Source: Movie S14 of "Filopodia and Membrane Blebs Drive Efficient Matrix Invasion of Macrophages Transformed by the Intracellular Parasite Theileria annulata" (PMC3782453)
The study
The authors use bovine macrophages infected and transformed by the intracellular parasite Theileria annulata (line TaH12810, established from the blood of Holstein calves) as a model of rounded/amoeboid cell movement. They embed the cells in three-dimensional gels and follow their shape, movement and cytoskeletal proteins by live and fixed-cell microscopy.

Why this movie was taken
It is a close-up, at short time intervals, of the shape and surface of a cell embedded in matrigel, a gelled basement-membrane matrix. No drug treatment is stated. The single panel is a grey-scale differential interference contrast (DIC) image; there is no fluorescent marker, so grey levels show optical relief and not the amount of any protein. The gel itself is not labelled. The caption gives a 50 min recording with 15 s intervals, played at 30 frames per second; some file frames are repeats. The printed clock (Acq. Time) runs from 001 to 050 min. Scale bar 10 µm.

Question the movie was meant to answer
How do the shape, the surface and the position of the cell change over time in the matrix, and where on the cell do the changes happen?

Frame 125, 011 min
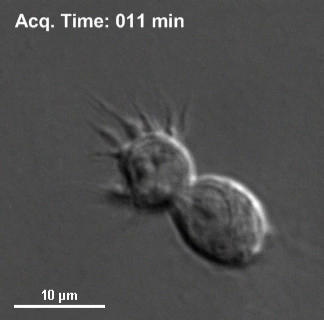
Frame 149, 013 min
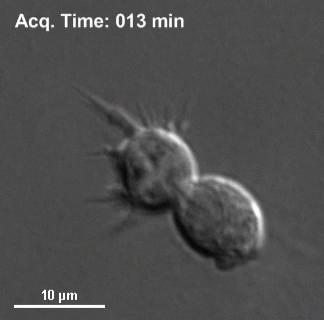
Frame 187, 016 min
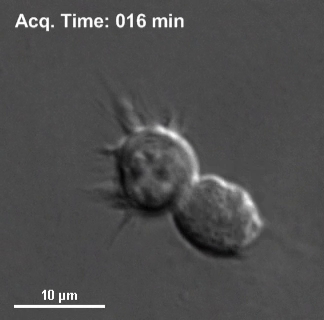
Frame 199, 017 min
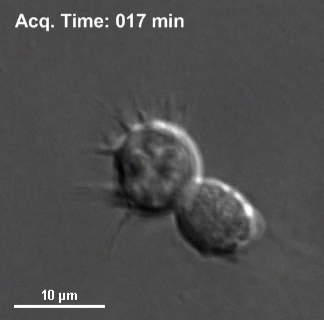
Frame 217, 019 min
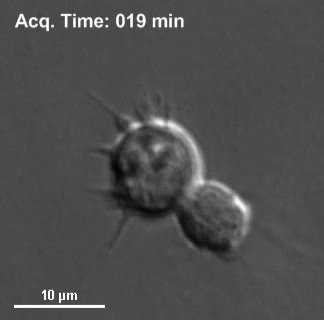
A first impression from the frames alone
The rear empties fast only after a large internal body has reached and apparently passed the waist. Seen: the rear keeps nearly its full size to about 13 min while its concentric, dark-centred body moves to the waist. The body's outline is lost at 13-14 min, and from about 16 min the rear shrinks quickly (area from about 78 to 19 µm² by 27 min) through a waist of roughly constant width. Known: nuclei can limit passage through narrow pores. Inference: the body may plug the waist and hold back flow, so its release starts the emptying. A rise in rear contractility at the same moment would look the same.

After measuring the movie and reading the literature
Cell's rear empties faster as nucleus crosses waist
In one hourglass-shaped parasite-infected macrophage squeezing through a gel, the back half shrank slowly until a nucleus-like body crossed the narrow waist and then emptied about five times faster, but in a second cell fast emptying came only about 30 minutes after a similar body had crossed.

The timing is real in one cell; the cause is untested, and the one other cell in which a passage could be followed does not show the same close timing.

The S14 macrophage is an hourglass: a spiky front lobe, a narrow waist, and a large rear lobe holding a round body with a dark centre. Using only non-repeated images, the rear goes slowly from 99 to 88.5 µm² by 12 min, then to 79.5 at 15 min, 55 at 18 min and 26 at 22 min. The break falls at 13.75-15.25 min whether area, volume or radius is fitted, and the volume rate rises about fivefold (12 to 58 µm³/min). The waist stays near 6.5 µm across the break. The front gains what the rear loses, so this is transfer, not drift or focus.

The body's rear rim reaches the waist at 13-14 min. Dark material lies in the waist at frames 148-163; by frame 190 (about 17 min) the rear is evenly granular, and later a ringed body is in front. The paper's DNA stains of matching stages make the host nucleus the likely identity. A refinement: flow speeds up from about 12.5 min, during passage, and about one nuclear volume leaves the rear before the full rate starts near 16 min.

Does the nucleus hold back the flow? Rear blebs are present early, and rear-edge motion does not rise before or during passage, so no visible burst of contraction comes first. That favours a gate, but DIC cannot show myosin. Two rivals stay open: a contraction step after passage, as the paper's rear ERM signal suggests, and surface tension driving flow once the front outgrows the rear, at about 16.25 min.

S7 goes against a simple gate. A ringed body is in front by about 95-100 min, but the rear rate rises only slightly, from 2.5 to 3.7 µm³/min, and doubles only after 130 min. So close timing holds in 1 of 2 cells, and clearing the waist is not enough. In S9 and S13 a nucleus-like body stays behind the neck, which tests nothing about timing.

The source paper already states that nuclear compressibility restricts passage and places rear contraction after it. Later models and cell work treat nuclear resistance and rear pushing; one very close paper could not be opened. What is left as new is the measured time course and the S14-S7 contrast. Labelling DNA and myosin in many two-lobed cells would decide.

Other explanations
1) Rear contractility or cortex stiffening rises at about the same time (about 30%). For: the paper finds ERM proteins at the rear once nuclear passage is done (Fig 3A), and with Rho-kinase inhibition the nucleus failed to cross. Against: no rise in rear-edge motion before the break; DIC cannot see myosin. Untested.
2) Two-balloon pressure instability (about 20%): once the front lobe is larger than the rear, surface tension alone drives flow forward ever faster. For: radii cross at about 16.25 min (front 4.4, rear 4.5 µm), where the full rate starts. Against: the rise begins at 12.5 min with the rear still larger (5.06 against 4.07 µm), and in S7 the front outline is larger than the rear by about 80 min, long before fast emptying (115 against 66-72 µm², rough mask with protrusions, one drop to 94 at 90 min). Untested.
3) Emptying is only the nucleus leaving (under 5% as sole cause). The 12.5-16 min drop, about 110 µm³, is near the volume of a 6 µm sphere, but full-rate emptying continues afterwards.
4) Artefact of repeats, drift, focus or outline (under 3%): the front gains what the rear loses.

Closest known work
Nearest opened: PMC3782453 (source): same cell, same order, nuclear restriction already stated. Left as new: the measured rear time course with its break in S14, and the contrast with S7.
PMC7480866 (opened in passages): simulation of rear-squeezing with nucleus and fluid; nuclear elasticity resists rear contraction and rear pressure helps. Model, no two-lobe emptying curve in the passages read.
PMC11338266 (opened in passages): cancer cells in channels; nuclear deformation goes with calcium rise and rear pushing. Follows the nucleus, not rear volume, in the passages read.
PMC11234373 (Keys 2024; title seen only in the PMC11338266 reference list; not in the open collection): possibly the closest and could contain the kinetics.
PMC12867410, PMC4796365: abstract openings only; nucleus as barrier.

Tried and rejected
First lobe cut jumped after 20 min; replaced by a waist tracked between frames, with similar values before that. First S7 areas had a scale error because the bar row was joined to other bright pixels; corrected with the 92 px bar in a check. Front circle fits are unreliable before about 8 min (overlay). S7 front area is a rough mask. Rear area in S9 and S13 was judged by eye only. 'Keeps nearly its full size to 13 min' was softened. My first statements of gate probability (55%) and S7 lag (about 40 min) were lowered and corrected. 'Passage triggers fast emptying' as a general rule is rejected: S7 speaks against it.

